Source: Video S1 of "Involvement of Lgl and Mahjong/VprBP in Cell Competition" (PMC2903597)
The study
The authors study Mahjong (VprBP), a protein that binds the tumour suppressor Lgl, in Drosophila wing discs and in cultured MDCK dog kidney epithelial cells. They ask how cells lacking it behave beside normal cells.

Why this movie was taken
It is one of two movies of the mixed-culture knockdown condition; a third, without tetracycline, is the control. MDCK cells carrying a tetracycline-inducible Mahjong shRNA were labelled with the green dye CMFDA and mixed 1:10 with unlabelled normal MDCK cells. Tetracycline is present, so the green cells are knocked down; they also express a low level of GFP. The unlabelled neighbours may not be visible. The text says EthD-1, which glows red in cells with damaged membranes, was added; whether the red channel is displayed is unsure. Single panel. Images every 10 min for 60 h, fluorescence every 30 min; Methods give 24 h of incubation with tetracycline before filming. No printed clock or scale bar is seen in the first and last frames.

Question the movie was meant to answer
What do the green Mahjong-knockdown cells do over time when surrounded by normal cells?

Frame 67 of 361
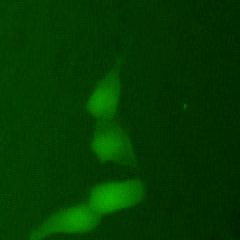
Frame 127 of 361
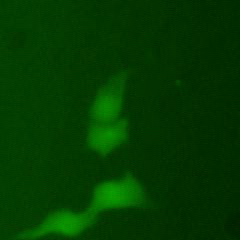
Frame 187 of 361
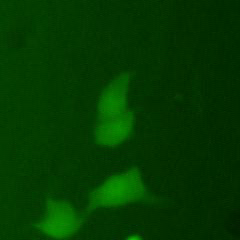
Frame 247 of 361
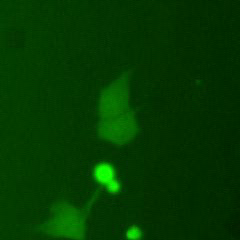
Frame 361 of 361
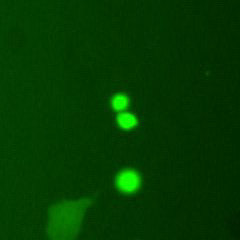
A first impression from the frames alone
Two touching knockdown cells collapse almost together, with the first apparently ahead of the second. Seen: both cells are flat at frame 309. At frame 319 both are crumpling, but the uppermost already has a compact bright core with a fibrous skirt, while the second is still spread and fibrous. By frame 330 both are compact phase-bright bodies. These cells had been flat for some 300 frames, so near-simultaneous failure of exactly the touching pair suggests coupling across their shared border (tension, a calcium or ATP signal, or a shared junction giving way). The unequal stage at frame 319 hints at a direction, uppermost to second. Known: dying epithelial cells can signal to neighbours. Inference: the pair may behave as one mechanical unit. Similar knockdown level and shared history could also bring sisters to the threshold together.

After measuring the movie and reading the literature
Two touching loser cells collapse together once
In one of three adjoining pairs of Mahjong-depleted cells both cells shrivelled within the same frame interval, but in the other two pairs one cell far outlasted the other, and an unconnected depleted cell in a second field filmed in the same run collapsed at that same moment, so death passing through contact is not shown.

First, what the claim needs and lacks. Synchrony appears in 1 of 3 adjoining depleted pairs. The first reader's own test, comparing with shuffled pairs, does not favour contact: with the observed times, 1 of 3 pairings in S1, and 9 of 15 pooled with S2, would contain a synchronous pair. Killing or severing one partner, lineage and reporters cannot be tested here.

In this culture, MDCK cells depleted of Mahjong lose out to normal neighbours and are pushed out as they die. The two upper depleted cells do fail together, more tightly than claimed. Both are flat in phase through frame 311 and both crumpled and bright in frame 312; bright-pixel fractions go from zero to 0.229 and 0.054 in that interval. The change is local, with no jump in drift or focus. The upper cell rounds at 314-315, the lower at 317-318. The image cited for order, green frame 319, is an exact copy of 313, so onset order is unresolved. Fig 3A's clock suggests about 5 min per frame rather than the legend's 10.

Touching is not enough. In the same field the lower cell begins to round about frame 194-197, yet its strand-linked partner is flat at the end, over 160 frames later. In S2 the broadly adjoining pair collapses at 126-128 and 311-312. Two uniform independent times agree within one frame in 0.8% of trials, but any two of five late deaths do so in 12%.

There is a complication. S1 and S2 share stage jitter at zero lag (r=0.874, against at most 0.254 when shifted) and S3 does not, so the two were very probably filmed in one run, although their brightness and sharpness do not correlate. The S2 cell failing at 311-312 did so with the S1 pair, without contact. Against a run-wide jolt, a detector that finds these collapses shows no wider burst at 312, and other labelled cells survive. The match was noticed afterwards.

The paper shows both corpses at 52 h and pools death frequencies (Fig 3C, S4, S8); Fig S5 is the all-knockdown control. Passages read do not discuss timing. Death spreading between cells is known, for example through TNF and JNK. What remains new is one timed example. I give similar thresholds plus chance 40%, a shared local trigger 35%, a run-wide trigger 20%. The simultaneous onset is real; its cause is untested.

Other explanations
1. Similar threshold plus chance (shared history, density, perhaps sisters), about 40%, as likely as or likelier than the coupling account. For: equal label (ratio 0.87-1.03), same surroundings, chance figures of 12% and 1 of 3. Against: shared state usually correlates death over hours, not one frame (established knowledge); lineage unseen.
2. Run-wide trigger (stage, light, temperature, medium), about 20%. For: S1 and S2 share stage jitter at zero lag, r=0.874 (y) and 0.635 (x), against maxima 0.254 and 0.418 over circular shifts; S3 gives 0.11-0.15, so S1 and S2 were very probably filmed in one run, and 3 labelled cells in two fields failed within about two frames. Against: no focus, brightness or drift step; no burst among other cells at 312 - 5 change peaks >20 in S1 including the pair (95th percentile 5) and 3 in S2 (95th percentile 4), with the known collapses detected as positive controls; the S1 lower-left cell and S2 edge cells survive; the match was noticed afterwards.
3. Phototoxic pulse, within 2 and under 5%: onsets have no fixed relation to displayed green frames; true exposure times uncertain.
4. Splice, focus or stale frame: about 2% for the synchrony; true for the frame-319 picture.
5. Fusion or open bridge, about 3%: the dye dip fades, but two nuclei and two separate bodies remain.

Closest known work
Nearest opened: PMC3779319, Perez-Garijo 2013 (passages): dying cells induce further apoptosis through Eiger/TNF and JNK, explaining cohort death. Same: death correlated between cells; JNK inhibition also lowers Mahjong losers' death. Differs: tissue scale, fly disc and mouse follicle, not a pair failing in one frame. What is left as new is only one timed example in an MDCK loser pair, with no mechanism.
PMC2903597 (opened): same cells and deaths; no synchrony in passages read.
PMC4848481 (opened, passages): scribble-knockdown MDCK losers killed by compaction through p53, a shared-crowding route; no pair timing in passages read.
PMC6303304 (abstract only): sister correlations in division and apoptosis timing.
PMC11558136 (search result only): collective extrusion with different aPKCi expression.

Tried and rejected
- Frame 319 as evidence of order: duplicate of 313.
- Drift or focus step at 312: none.
- Dye leak at onset: none detected, but peaks saturated.
- First brightening count missed the visible S1 collapse, so its silence was discarded. A second detector finds the known S1 and S2 collapses and shows no wider burst at 312.
- Shuffled pairs: does not favour contact.
- S1/S2 brightness and sharpness do not correlate, which counts against the same-run reading; only stage jitter links them.
- Light-exposure phase: inconsistent across deaths.
- Searches for synchronous death of adjoining MDCK cells gave no direct report; weak evidence of absence.

